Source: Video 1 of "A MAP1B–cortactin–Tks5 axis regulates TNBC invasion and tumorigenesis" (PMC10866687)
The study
The authors work with human triple-negative breast cancer cell lines and ask what the microtubule- and actin-binding protein MAP1B does in cell growth, migration and invasion. One part concerns invadopodia, actin-rich protrusions of the plasma membrane that can degrade the extracellular matrix.

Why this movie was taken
It is the control (mock-transfected, no MAP1B siRNA) for a companion movie of MAP1B siRNA-treated cells. The cells are MDA-MB-231 stably expressing cortactin-GFP (green, the only channel). Cortactin is an actin regulator; the paper uses cortactin-GFP dots on the ventral cell surface to follow invadopodia-like structures, and also describes cortactin at the leading edge and in peripheral ruffles. Live confocal imaging on gelatin- or fibronectin-coated glass; single panel, one cell near the centre and parts of others at the borders. Images every 5 min for 1 h, played at 3 frames per second; the file repeats frames (about 12 distinct). No clock, labels or scale bar are visible in the frames shown.

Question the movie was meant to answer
In control cells, how does the cortactin-GFP signal, including any dots, behave over the hour?

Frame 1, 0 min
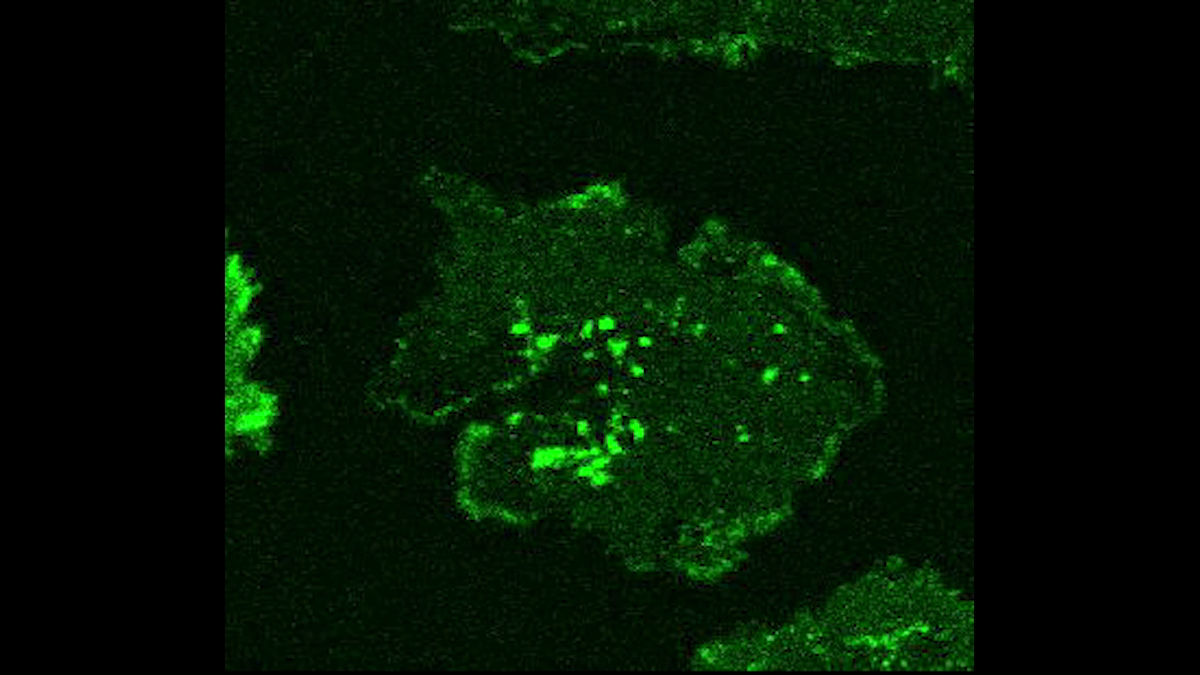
This MDA-MB-231 cell is running branched actin assembly at two kinds of site, and cortactin-GFP marks both. Cortactin binds the Arp2/3 complex and F-actin and stabilises branch points, so it gathers where dendritic actin networks push on membrane. In lamellipodia and ruffles that push drives spreading and migration. In invadopodia, known from other work, Src-family signalling, N-WASP and cortactin build an actin core on the ventral membrane, and mature ones receive MT1-MMP to degrade matrix.

At the start, the central cell is broadly spread, with cortactin in discontinuous arcs along its margin, as expected if several edge segments are protruding or ruffling without one dominant front. Beneath the cell body, about two dozen compact puncta stand well above the diffuse cytosolic pool; most cluster beside a cleft in the margin, some merging into larger patches, and a few lie scattered toward the opposite side. Their position suits invadopodia-like structures, but cortactin also labels endosomal actin, and matrix degradation is not imaged here, so identity and activity stay open. The neighbour beside the cleft has a much stronger cortactin edge, perhaps from higher expression or ruffling.

With MAP1B intact, the hour will test whether these puncta persist, move or turn over, setting the baseline for the knockdown.

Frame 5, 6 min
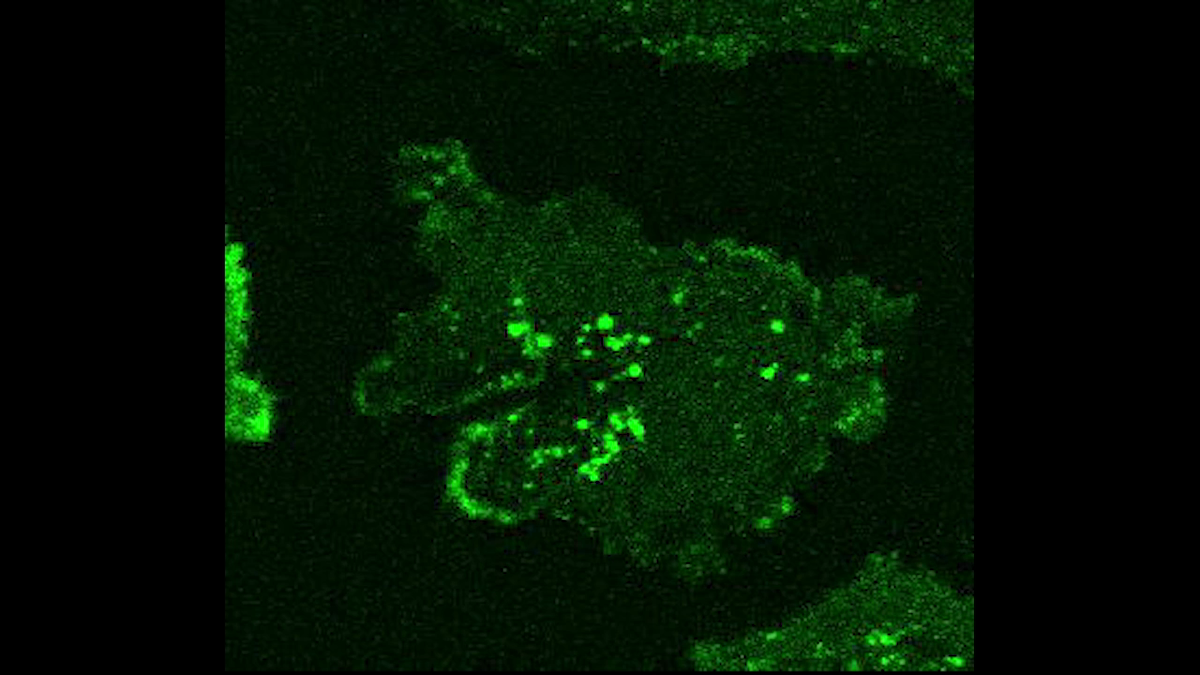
The cell is running its two cortactin-rich actin systems at different tempos. The margin reorganises within minutes: cortactin leaves the ruffle on the upper edge and thins along the lower edge, while protrusions extend from the upper-left corner and the far side, and the lobe below the cleft keeps a strong rim. Arp2/3 activity is probably switching off in some edge segments and on in others, so the cell remodels its outline without one dominant front.

The puncta mostly hold their places, including the three isolated ones on the far side. This favours substrate-anchored, invadopodia-like structures over freely moving endosomes, although anchored sites could still exchange cortactin molecules rapidly. Their cortactin content is not all stable: the largest patch beside the cleft has been reduced to a few smaller, dimmer dots, and a fourth, lower far-side punctum falls to about half its signal but leaves a trace at the same position. Local actin disassembly is likely, but a small focus change could contribute.

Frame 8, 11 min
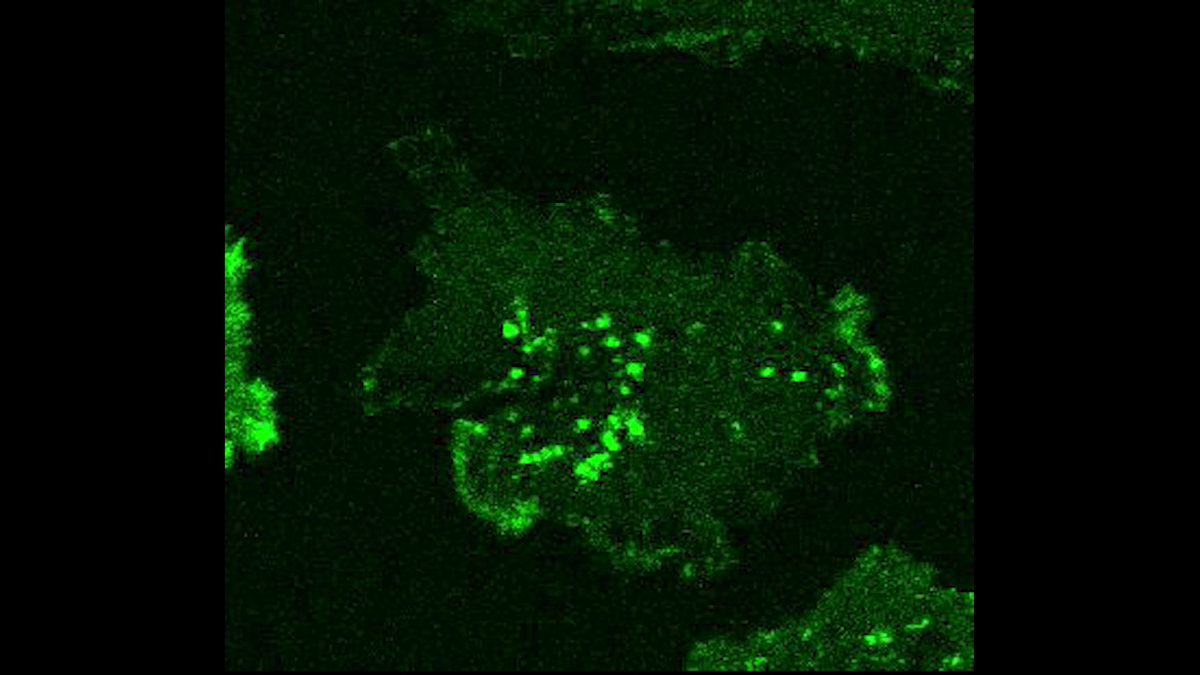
The cell keeps redistributing branched-actin assembly along its margin while most ventral puncta stay in place. On the far side, cortactin concentrates into a compact rim as the thin projection there withdraws. A fresh ruffle lights up along the lower edge, whereas the upper-edge arc fades and the upper-left protrusion loses most of its cortactin yet remains extended. In the lobe below the cleft, the rim thins and cortactin gathers at its base. Such local switching probably reflects Rac–Arp2/3 activity shifting between segments, though activity itself is not reported here.

The three far-side puncta are still in position, but one dims and another brightens, so a fixed site can change its cortactin content. Beside the cleft, one bright dot appears or strengthens and another fades, while the lower cluster persists and partly coalesces. Because gains and losses occur side by side, a uniform focus shift is an unlikely explanation; local actin assembly and disassembly at anchored sites fits better. The small dots behind the far rim could be new puncta or ruffle remnants.

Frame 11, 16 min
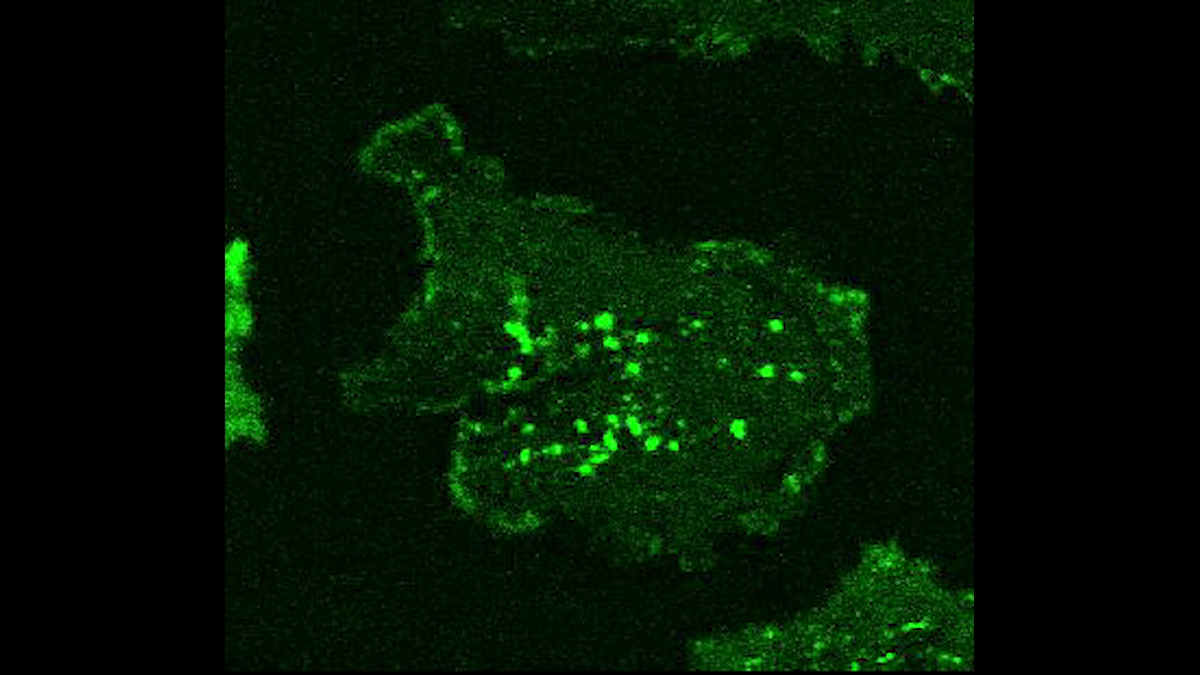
The cell restarts branched-actin assembly at an edge that had gone quiet. The upper-left protrusion, which had lost most of its cortactin, broadens into a fan with a continuous cortactin rim, and the adjacent flank gains a thin line. Meanwhile the compact far-side rim disperses, the lower-edge ruffle fades, and cortactin appears along the lower far margin, so no single front has yet taken over.

Ventrally, the clearest event is a punctum regaining strength: the lower far-side site, dim since 6 min, becomes one of the brightest dots within a frame interval, at the same position and about three times its previous signal. That fits cortactin and actin building up again at a fixed site, probably an invadopodia-like structure being refilled, rather than an arriving vesicle. The three neighbouring puncta hold their places. Beside the cleft, the largest patch of the lower cluster shrinks while two dots appear or strengthen nearby, consistent with local turnover. The small dots behind the far rim have largely gone with it, favouring ruffle remnants over persistent puncta.

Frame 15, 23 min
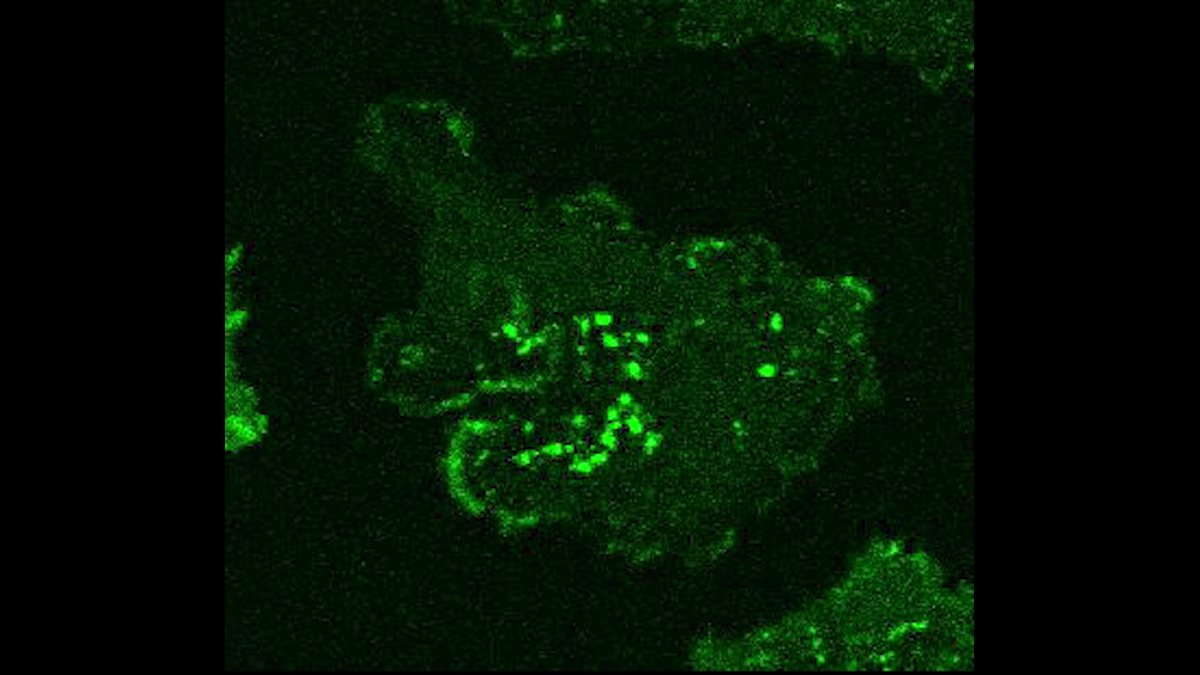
The cell draws cortactin out of one of its ventral sites almost as quickly as it loaded it. The lower far-side punctum that had just become one of the brightest falls back to about its 11-min level at the same position, and one of its three neighbours has nearly gone, while the other two stay bright and in place. Because bright and dimmed sites lie side by side, local disassembly fits better than a focus shift. In fibroblasts carrying a Tks5 marker, invadopodia lasted about 17 min on average (PMC5388532), so losses on this timescale are plausible for such structures, although maturation is not reported here. Beside the cleft, several puncta persist and the lower cluster links into a nearly continuous chain, probably through added cortactin at and between existing sites.

Branched-actin assembly at the margin now favours the cleft: the lobe below it regains a strong crescent, and cortactin lines the opposite bank as the gap between them narrows. The lobe above the cleft draws back and rounds up, with a small cortactin ring inside, possibly a ruffle or macropinosome. The upper-left fan's rim and flank line weaken as a new bulge pushes out along the upper edge.

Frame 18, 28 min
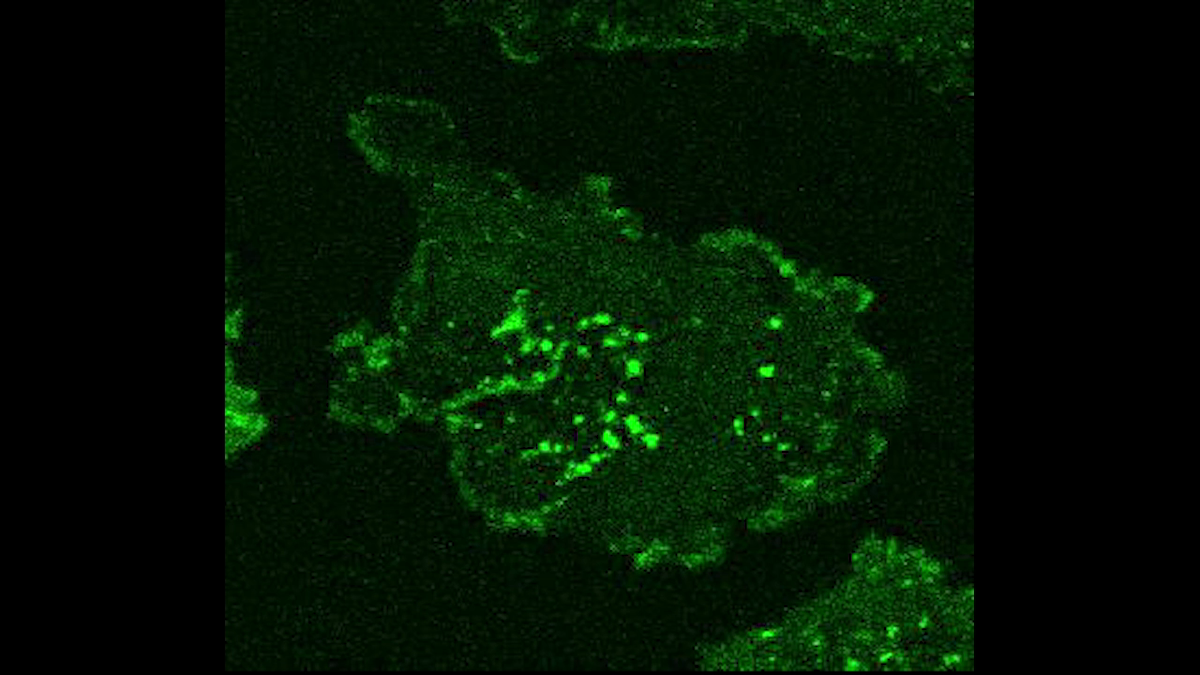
The cell brings the two banks of its cleft together and refills a ventral site it had let dim. The cleft's upper bank gains a nearly continuous cortactin line as the crescent on the lower lobe fades, and the two edges now touch at the mouth, where a dark gap remained at 23 min; overlap and true joining cannot be told apart here. The lobe above the cleft, which had been drawing back, pushes outward with cortactin clumped at its ruffled end. The far margin advances and gains patchy cortactin, while the upper-edge bulge shrinks to a knob and the upper-left fan narrows. The cell's projected area rises by about a tenth, so spreading outweighs withdrawal, but protrusion on opposite sides still argues against one dominant front.

Ventrally, the lower far-side punctum that dimmed at 23 min brightens again in place, and a few small dots appear near it. A scaffold probably stayed there and regathered cortactin and actin. The neighbour that had nearly gone does not return, and the other two stay in place. Beside the cleft, the nearly continuous chain separates into dots and short segments, and a patch above the cleft enlarges, so cortactin keeps redistributing among largely fixed sites.

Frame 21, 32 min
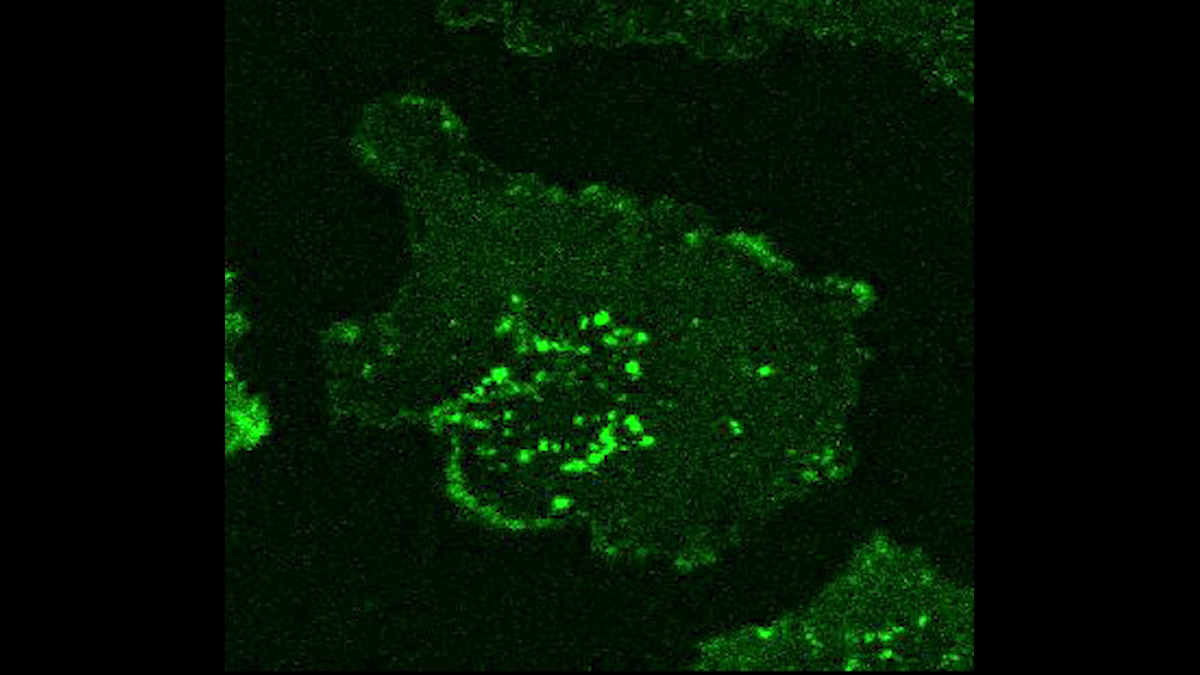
The cell swings its marginal actin assembly back across the closing cleft. The lower lobe rebuilds a sharp cortactin crescent that had faded by 28 min, while the lobe above the cleft loses most of its clumps. The far margin gives back its recent advance, keeping a cortactin line on its upper shoulder and a few patches near its lower corner. Such reversals within one interval suggest that protrusions are tried and withdrawn rather than consolidated into a front. Between the lobes, the unlabelled gap, about half of the cleft zone at the start, is down to about an eighth, and the upper-bank line breaks into beads there, so the banks have probably met or overlapped.

Ventrally, the upper far-side punctum, present since the start, disappears within one interval, so even a site lasting nearly half an hour can lose its cortactin abruptly. The two remaining bright ones hold position, and the small dots near the lower one vanish. Beside the cleft, the enlarged patch splits into small dots, while the lower cluster fuses again and a bright punctum appears just inside the crescent. This is probably local actin turnover, although the new punctum could be a ruffle fold.

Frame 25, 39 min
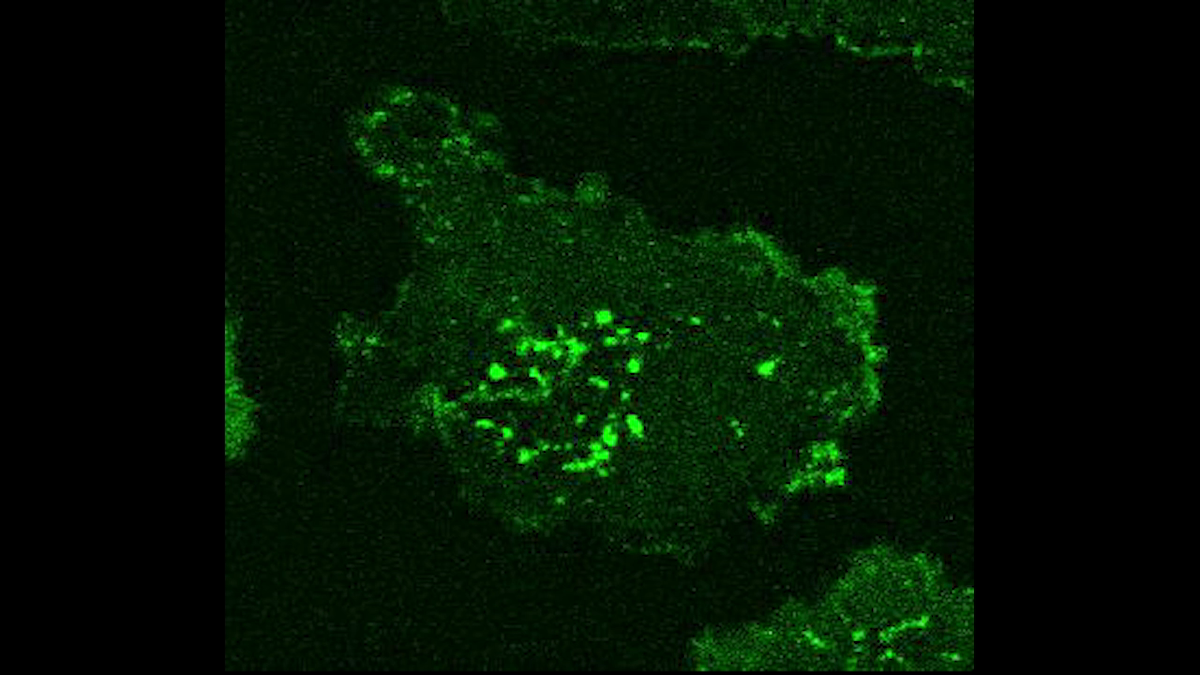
The cell switches its strongest marginal branched-actin assembly from the lower lobe to the far side. The lobe's sharp cortactin crescent is gone, but diffuse signal still fills the area to about the former edge, so the lobe has probably stopped pushing without retracting. The far margin pushes out again behind a nearly continuous cortactin band, and its lower corner gathers a dense, ruffle-like patch. The upper-left fan's cortactin breaks into small clumps around its border, perhaps ruffle folds. With this third reversal, the far side is a repeatedly reactivated segment, not yet a lasting front.

Ventrally, the upper of the two remaining far-side puncta strengthens in place while the lower, which recovered at 28 min, dims to a faint pair. A faint dot also returns at the site vacated at 32 min, a first hint that an emptied position can be used again. Beside the cleft, several bright dots hold position as the beaded upper-bank line blurs and a new patch forms deeper in the cluster, so local turnover continues among persistent sites. The punctum inside the crescent fades with it, which favours a ruffle fold, though a short-lived ventral site remains possible.

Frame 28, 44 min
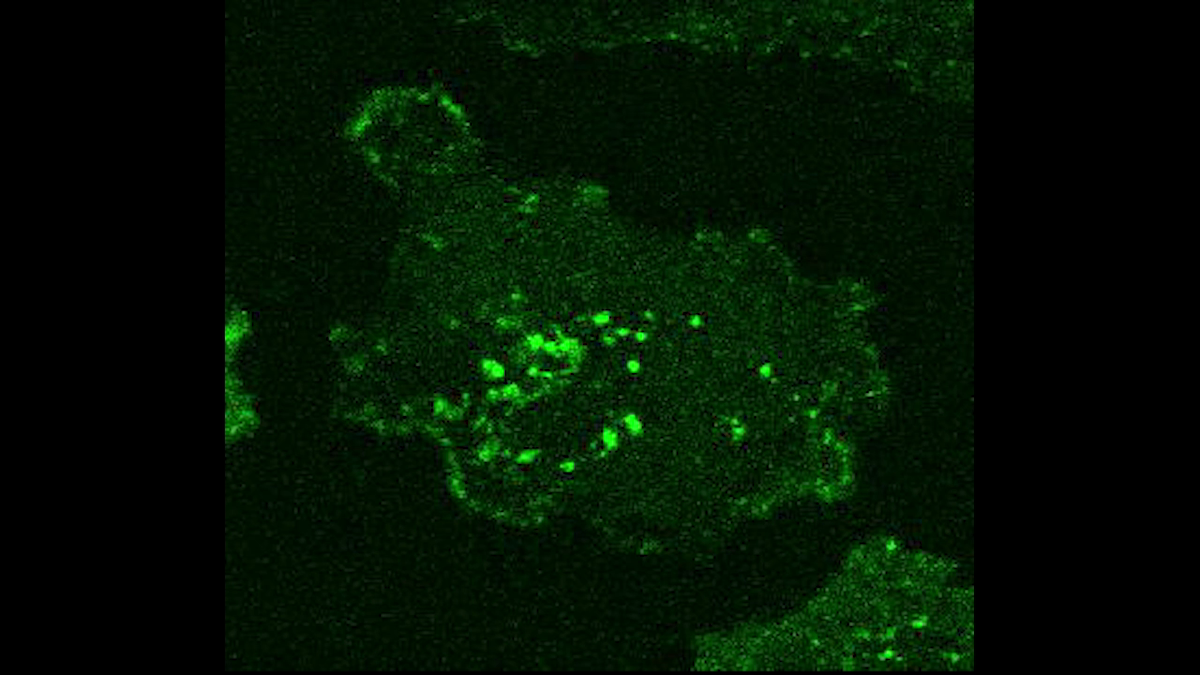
The cell refills a ventral cortactin site that had dwindled. The lower far-side pair brightens again in place, as that site did at 16 and 28 min, so a dim site need not be a dismantled one; some scaffold or adhesion probably remains and regathers cortactin and actin. The upper of the two far-side sites persists but is smaller, and a faint dot between it and the cleft cluster strengthens where it stood. Within the cluster, the lower chain dissolves, leaving two bright puncta in place and a small remnant, while the deeper patch expands into a ring-like group. This mix of gain and loss again favours local turnover over a focus shift.

At the margin, the far side loses most of its cortactin band without clearly retracting, so its push has probably stalled. Its lower corner still spreads, with the dense patch opening into a thin, looped rim. Cortactin also returns to the lower lobe's crescent and joins the upper-left fan's clumps into a rim, so protrusion is still passed among segments rather than held by one.

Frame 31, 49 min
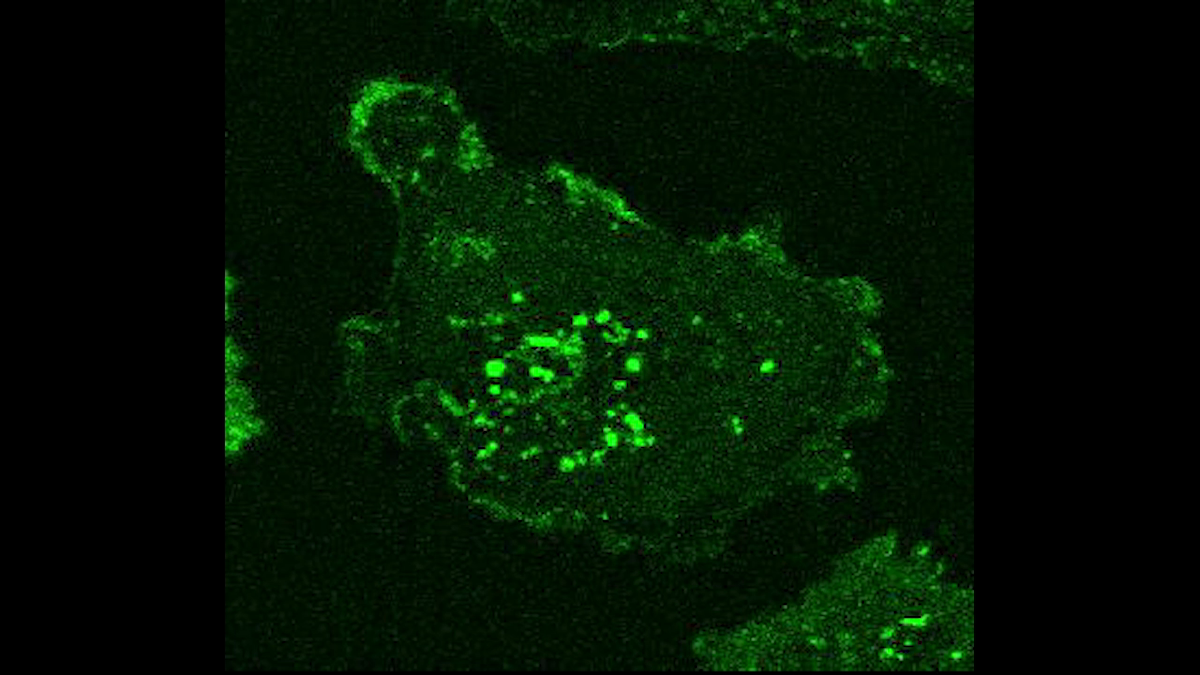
The cell now puts its strongest marginal branched-actin assembly into its upper side. The upper-left fan gains a thicker, nearly continuous cortactin rim and a thin line returns down its flank, while the scattered patches on the upper edge give way to a solid band. At the far lower corner the looped rim breaks down to small remnants and the edge draws in, so that spread was not stabilised. The lower lobe keeps only a thin crescent.

Ventrally, sites build up in and around the cleft cluster. A faint dot on its upper border becomes bright in place, another appears beside a persistent punctum, and the lower chain partly re-forms around its two survivors. The ring-like group separates into a short bar and a bright pair, probably through local turnover. Better ventral focus could sharpen some dots, but the dot toward the far side, bright at 44 min, fades, so focus alone does not explain the pattern. The upper far-side punctum and lower pair hold position.

